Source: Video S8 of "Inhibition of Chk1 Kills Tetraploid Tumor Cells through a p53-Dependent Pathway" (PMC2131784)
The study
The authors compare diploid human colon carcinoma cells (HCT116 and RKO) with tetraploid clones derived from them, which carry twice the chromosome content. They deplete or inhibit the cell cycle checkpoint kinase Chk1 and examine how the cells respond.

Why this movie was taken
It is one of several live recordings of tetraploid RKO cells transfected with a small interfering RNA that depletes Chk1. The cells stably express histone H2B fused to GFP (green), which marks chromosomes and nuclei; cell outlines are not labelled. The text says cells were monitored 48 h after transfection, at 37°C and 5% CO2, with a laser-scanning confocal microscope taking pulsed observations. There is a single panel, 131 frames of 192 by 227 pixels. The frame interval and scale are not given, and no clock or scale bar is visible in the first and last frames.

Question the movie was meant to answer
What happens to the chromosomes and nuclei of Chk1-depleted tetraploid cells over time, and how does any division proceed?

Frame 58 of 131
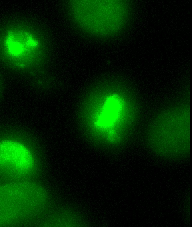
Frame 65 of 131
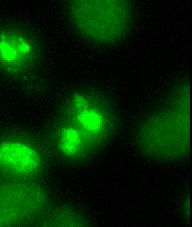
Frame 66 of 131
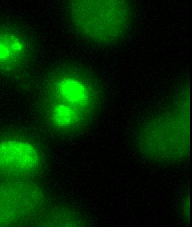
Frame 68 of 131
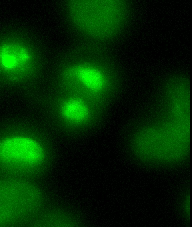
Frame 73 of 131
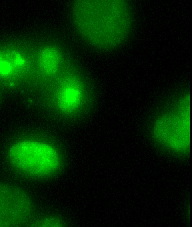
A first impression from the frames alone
The third mass may be the old unaligned cluster, not a third spindle pole's set. Seen: a small, dimmer cluster lies beside the plate at frames 56-60, one is separate at frame 64, and a small dim mass sits next to the larger bright mass at frames 65 and 67. By frames 95-97 the two main nuclei look similar in size, although the split at frames 65-66 looked unequal. Inference: one piece can be followed loosely from before the split to after it, so the division may have been essentially two-way, with a few polar or lagging chromosomes left out. That would leave modest aneuploidy, unlike a tripolar division. The continuity is not proven, because the cell jumps and turns between frames.

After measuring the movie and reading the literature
Third chromosome mass may be a leftover cluster
In one dying Chk1-depleted cell that seems to split into three pieces, the smallest piece looks like a clump of chromosomes that was already off to one side before the split, while the other two pieces start out nearly equal; spindle poles were not labelled, so a weak third pole is not ruled out.

This rests on one cell, and the deciding tests (pole count, whole-volume DNA, labelled tracking) cannot be run on the movie. A tetraploid RKO cell lacking Chk1 enters mitosis at about frame 20. At frame 23 some chromosomes lie off the forming plate, but from frame 26 there is a single bar with little or nothing beside it to about frame 42. From about frame 55, specks appear beside the plate. At frames 63 and 64 a small mass stands clear of main chromatin that is still undivided. At 65 the main chromatin is two masses, with a small mass beside the upper one there and at 67.

The sizes lean toward the first reader's idea. The small mass holds 10-13% of segmented signal at 63, 64, 65 and 67, and the other two are 45:44 and 43:44 at 65 and 67. In Video S7, the declared tripolar cell, the plate is Y-shaped and each mass holds 29-41%.

Several measurements point the other way. The cluster is not visible at 61, 62 and 66. Its share is 5% or less at 58-60, where it is poorly separated. The main masses measure 55:45 to 63:37 in later frames. Share does not separate the classes alone: a third piece holds 21-23% in the two-way division of S5, and one S7 daughter reads 16-18% when decondensed. After frame 67 the third mass is not securely followed. Images are clipped and single-plane.

Two parts of the interpretation need changing. 'Old unaligned cluster' suggests chromosomes that never reached the plate; here a seemingly complete plate came first, so late loss fits better. Scattering after prolonged metaphase is known, but cohesion was not tested here. And modest aneuploidy is not shown as an outcome: the main masses stay compact to frame 123 and then fragment, while S7 daughters decondense.

The paper never called this cell tripolar. Its caption says apoptosis during metaphase, and Fig. 2B row V at 215' shows the three masses, which the passages read do not discuss. The finding therefore corrects a guess more than the paper. Related off-plate clusters appear in 1 of 5 other movies (S5).

I give about 65% to a two-way split with a minority cluster left out, 23% to apoptotic break-up alone, 10% to a weak third pole and 2% to artefact. Misalignment and lagging after Chk1 loss are already cited in the paper, so interest is low.

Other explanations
1. Apoptotic break-up of metaphase chromatin with no real anaphase (the authors' class): about 23%. For: caption 'Apoptosis during the metaphase'; masses never visibly decondense; final fragmentation. Against: two near-equal masses appear between frames 64 and 65 and persist for about 58 frames. Death could also begin during the delay, so this can overlap with the best reading.
2. Tripolar division with a weak third pole: about 10%. For: the third mass lies to the side of the division axis (roughly 105 degrees, by hand from coordinates); shares alone overlap between classes (see above). Against: single bar plate; small mass apart before the split; 10-13% against 29-41% at the matching stage of S7.
3. Focus or overlap artefact, or debris from the neighbouring dying cell: about 2% for frames 63-67 (textured, changes position with the cell), but quite plausible for the faint blob after frame 73.

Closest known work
Nearest opened: PMC2131784 (opened) shows this very cell and says Chk1 loss favours misalignment, lagging and death during or after mitosis. Left as new: only that, in this one cell, the small mass was apart before the split and the other two were near equal just after it.
PMC3149067 (opened at passages): prolonged metaphase leads to scattering from aligned plates by uneven cohesion loss; cells die or exit. Same: long plate, then off-plate chromosomes, then death. Differs: other perturbations and cells; exit there is non-anaphase-like; cohesion was not tested here.
PMC2289843 (opened at passages): DNA share varies widely between poles in multipolar divisions, so a small share alone cannot exclude a third pole.
PMC6359495 (abstract in search only): delayed alignment raises missegregation.

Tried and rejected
Tracking the third mass to frames 95-97: only a faint blob beside a dying neighbour, identity uncertain. Shares at 58 and 60: cluster too close to the plate to separate. First watershed with a global threshold merged masses with halo and neighbours; replaced by half-maximum with local background. Pole count from geometry: not decisive. The detector lost the cell at 63 and missed the cluster at 59. Share as a class test: failed as a stand-alone test, because S5 and late S7 overlap. Aneuploidy cannot be tested.

